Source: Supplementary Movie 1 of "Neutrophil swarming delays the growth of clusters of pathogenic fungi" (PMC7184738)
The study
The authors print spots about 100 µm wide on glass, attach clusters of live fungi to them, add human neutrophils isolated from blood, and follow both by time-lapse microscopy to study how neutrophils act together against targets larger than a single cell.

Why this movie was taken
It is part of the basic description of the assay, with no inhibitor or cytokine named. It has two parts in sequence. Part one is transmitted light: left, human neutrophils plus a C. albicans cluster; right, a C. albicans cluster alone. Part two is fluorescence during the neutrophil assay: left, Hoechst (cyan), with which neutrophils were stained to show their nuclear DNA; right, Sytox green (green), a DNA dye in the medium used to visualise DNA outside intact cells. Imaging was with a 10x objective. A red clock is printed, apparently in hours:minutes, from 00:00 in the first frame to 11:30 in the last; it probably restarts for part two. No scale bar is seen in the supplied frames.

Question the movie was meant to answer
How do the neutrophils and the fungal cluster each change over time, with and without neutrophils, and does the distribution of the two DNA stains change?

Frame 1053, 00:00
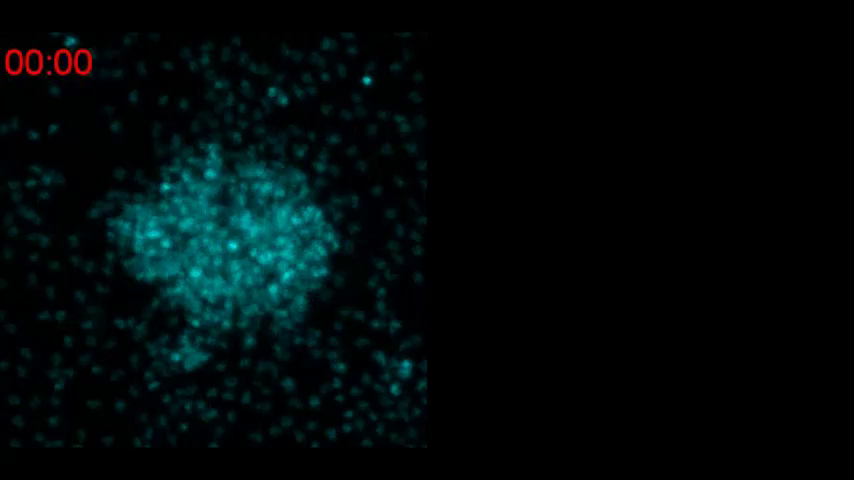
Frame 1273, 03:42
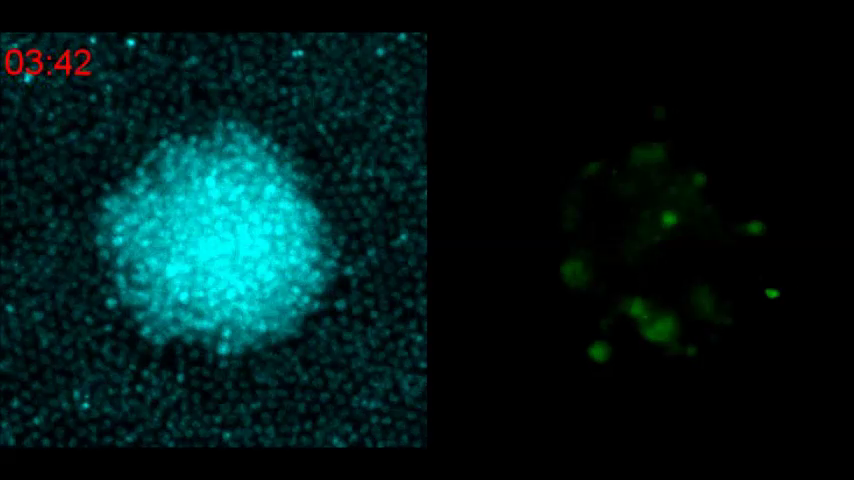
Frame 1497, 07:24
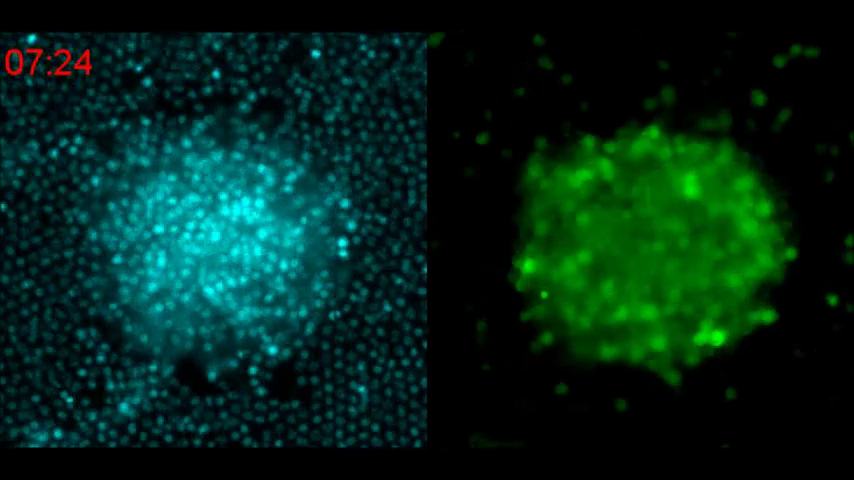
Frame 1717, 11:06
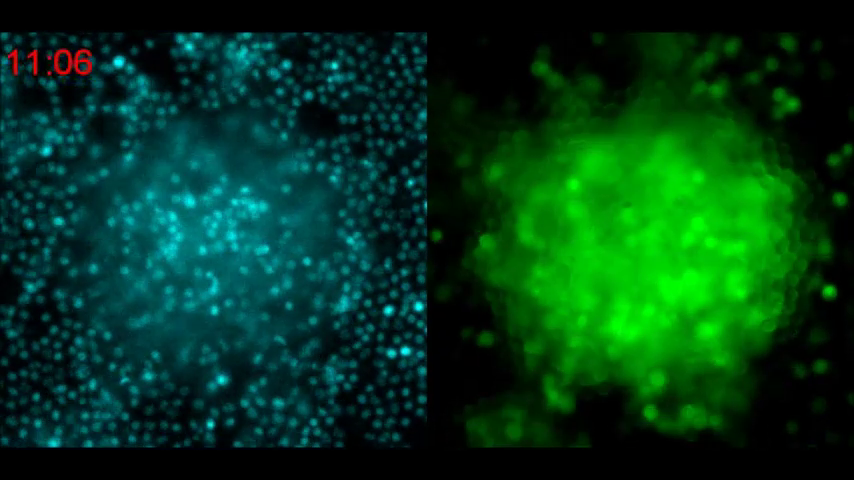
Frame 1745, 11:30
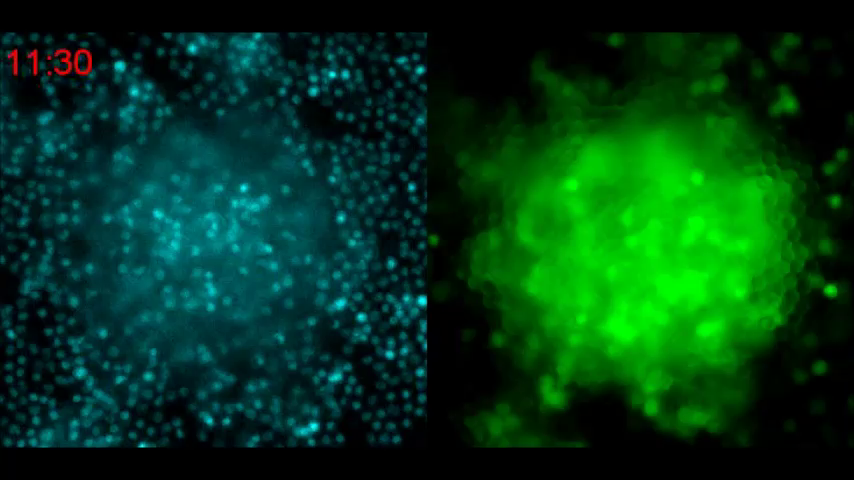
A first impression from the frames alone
Sytox exposure runs from the rim inward, then the interior overtakes the rim. Seen: Sytox starts at scattered, mostly marginal sites (03:42 to 04:06), forms a rim around a dark centre (04:54), fills in (06:36 to 07:24) and is then brightest inside (08:12 on). Hoechst at 04:54 shows the centre full of nuclei, so the dark centre is not an empty hole. Established: contact with fungi can trigger NETs, which would simply predict early exposure next to the fungus. In the separate transmitted recording, neutrophils gather at the patch margin by 00:05 while yeast are still visible in the middle. Inference: residence time may set rupture, with the earliest arrivals rupturing first. Outer cells may instead be worse off, inner cells may be kept intact by low oxygen (oxidase-dependent NETs need oxygen), or packing may delay the dye.

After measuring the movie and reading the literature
DNA exposure in a neutrophil swarm starts off-centre
In one filmed ball of human neutrophils around a fungal cluster, a dye that marks exposed DNA became bright in the outer zone roughly half an hour to an hour before the centre; the centre's later lead in brightness is probably just because the ball is thicker there.

Neutrophils that swarm over a Candida cluster eventually expose their DNA, which the authors read as release of extracellular traps. Does this happen everywhere at once or in an order? The tests that would settle the cause, confocal sections and a dye-access control, cannot be run on this movie, and only one swarm was filmed with Sytox.

In that swarm the order is visible. Sytox begins at separate spots, mostly far from the centre: at 3.2 h 7 of 11 lie at 80-115 px and 1 of 11 inside 50 px. A broken rim forms. Rim over core brightness reaches 1.98 at 4.9 h, when 15 of 16 rim sectors exceed the core, then falls to 1.03 at 7.4 h and 0.89 at 9 h. The dark centre is not a hole; Hoechst is brightest there. But it is a rim-weighted start, not a clean wave: at 3.7 h only 7 of 16 sectors exceed the core, and at low thresholds the deepest zone is no later than the edge.

The second half of the claim needs correction. The core is brightest after about 8 h, but it also holds the most DNA in projection. Divided by each ring's early Hoechst, Sytox stays lower in the core throughout (0.87 against 1.33 at 10.6 h); core Hoechst clipping makes this conservative. The interior does not overtake per unit of DNA.

Is the early rim biology? Patchy starts and compact core nuclei favour real rupture there. Within the rim, Sytox patches sit over Hoechst-poor areas (r about -0.4, p 0.02), but those areas were partly thin beforehand, and the change in Hoechst does not follow Sytox at any of four times. Slow dye entry and projection remain open. The proposed residence-time cause has no support: margin-first arrival was seen in a different recording and lasted tens of minutes, while the fluorescent swarm's first frame has its strongest Hoechst in the centre. Low oxygen or fungal contact could fit; nothing here separates them.

Replication is thin. Movie 2 has no Sytox. One other swarm, in Fig. 2a, looks similar by eye at 240 min; Supplementary Fig. 5 seems to reuse it.

The paper averages Sytox over whole swarms and its cartoon puts early traps in the core. I found no radial account in the text and figures opened; several figures were checked by caption only. The nearest paper, PMC10980821, describes spread outward from a stimulated plaque. What is left as new is the delayed core within a swarm on live fungus.

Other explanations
Dye access (about 30%): packing could slow Sytox. Test needed, permeabilised swarm, cannot be run. Against (inference): a small dye should cross about 100 µm in minutes; total signal rises to 11 h, so dye is not obviously used up; an inner spot is bright by 3.7 h, though it may lie on the roof. For: patches sit where Hoechst is thin.
Projection/optics (about 20% for the early rim): needs confocal sections, not available. Core Hoechst light is the brightest, so simple blocking is unlikely, but green light was not tested. Projection does explain the late core.
Residence time (about 10-15%): in the separate transmitted recording (1 swarm) cells gather at the margin while yeast stay visible in the middle (frames 94-100), but the middle is covered by about frame 112, within tens of minutes. The fluorescent swarm's first frame already has its highest Hoechst in the core (99 against 50 at 85-100 px); its arrival order was not filmed. No support.
Low oxygen in the core (about 25%): 1% oxygen reduces PMA-induced and spontaneous NETs (PMC5122589) and CGD cells show reduced NETs. No oxygen measured here.
Fungal contact at the margin (about 25%): in Fig. 2a Candida fluorescence is somewhat rim-weighted by eye. No fungal channel in this movie.
Percentages are judgement and overlap.

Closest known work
Nearest: PMC10980821 (opened in passages): NET release spreads from a plaque of stimulated cells to naive cells just outside, falling with distance; stresses NETs at the periphery of dense clusters. Same: Sytox by distance from a cluster edge. Differs: dHL-60 cells, no fungus, outward spread, no delayed core. Left as new: the rim-weighted start and delayed core inside a swarm on live Candida.
PMC7184738 (source, opened): same assay; Sytox over time, no spatial order found.
PMC12256248 (opened in passages): slower, lower Sytox in swarms on hyphae; no radial order in passages read.
PMC8298094 (opened in passages): pioneer neutrophils at the swarm centre release chromatin first in zebrafish wounds; nearly opposite geometry, earlier phase.
PMC10777075 (opened in passages): confocal swarming-on-a-chip, Sytox counted inside versus outside swarms; no rim/core order in passages read.
PMC5122589 (opened in passages): low oxygen lowers NET formation; possible mechanism only.

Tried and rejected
Sector correlation of Sytox with the mean-Hoechst ratio: null in the rim (rho -0.06, p 0.65; at 5.8 h 0.01, p 0.93), weak in the middle zone (rho -0.34, p 0.03; later -0.22, p 0.18) and core (p 0.08, 0.13). Change in Hoechst against Sytox with rotation null: no link, 0 of 8 tests. Local Hoechst texture: no link, 0 of 8. Nuclear peak counts per ring: too noisy and blurred by compression, though outer rings drop somewhat earlier. Onset at grey 10 and 20: no steady inward order. Movie 2 has no Sytox. Supplementary Fig. 5 control set aside as probably the same swarm as Fig. 2a.

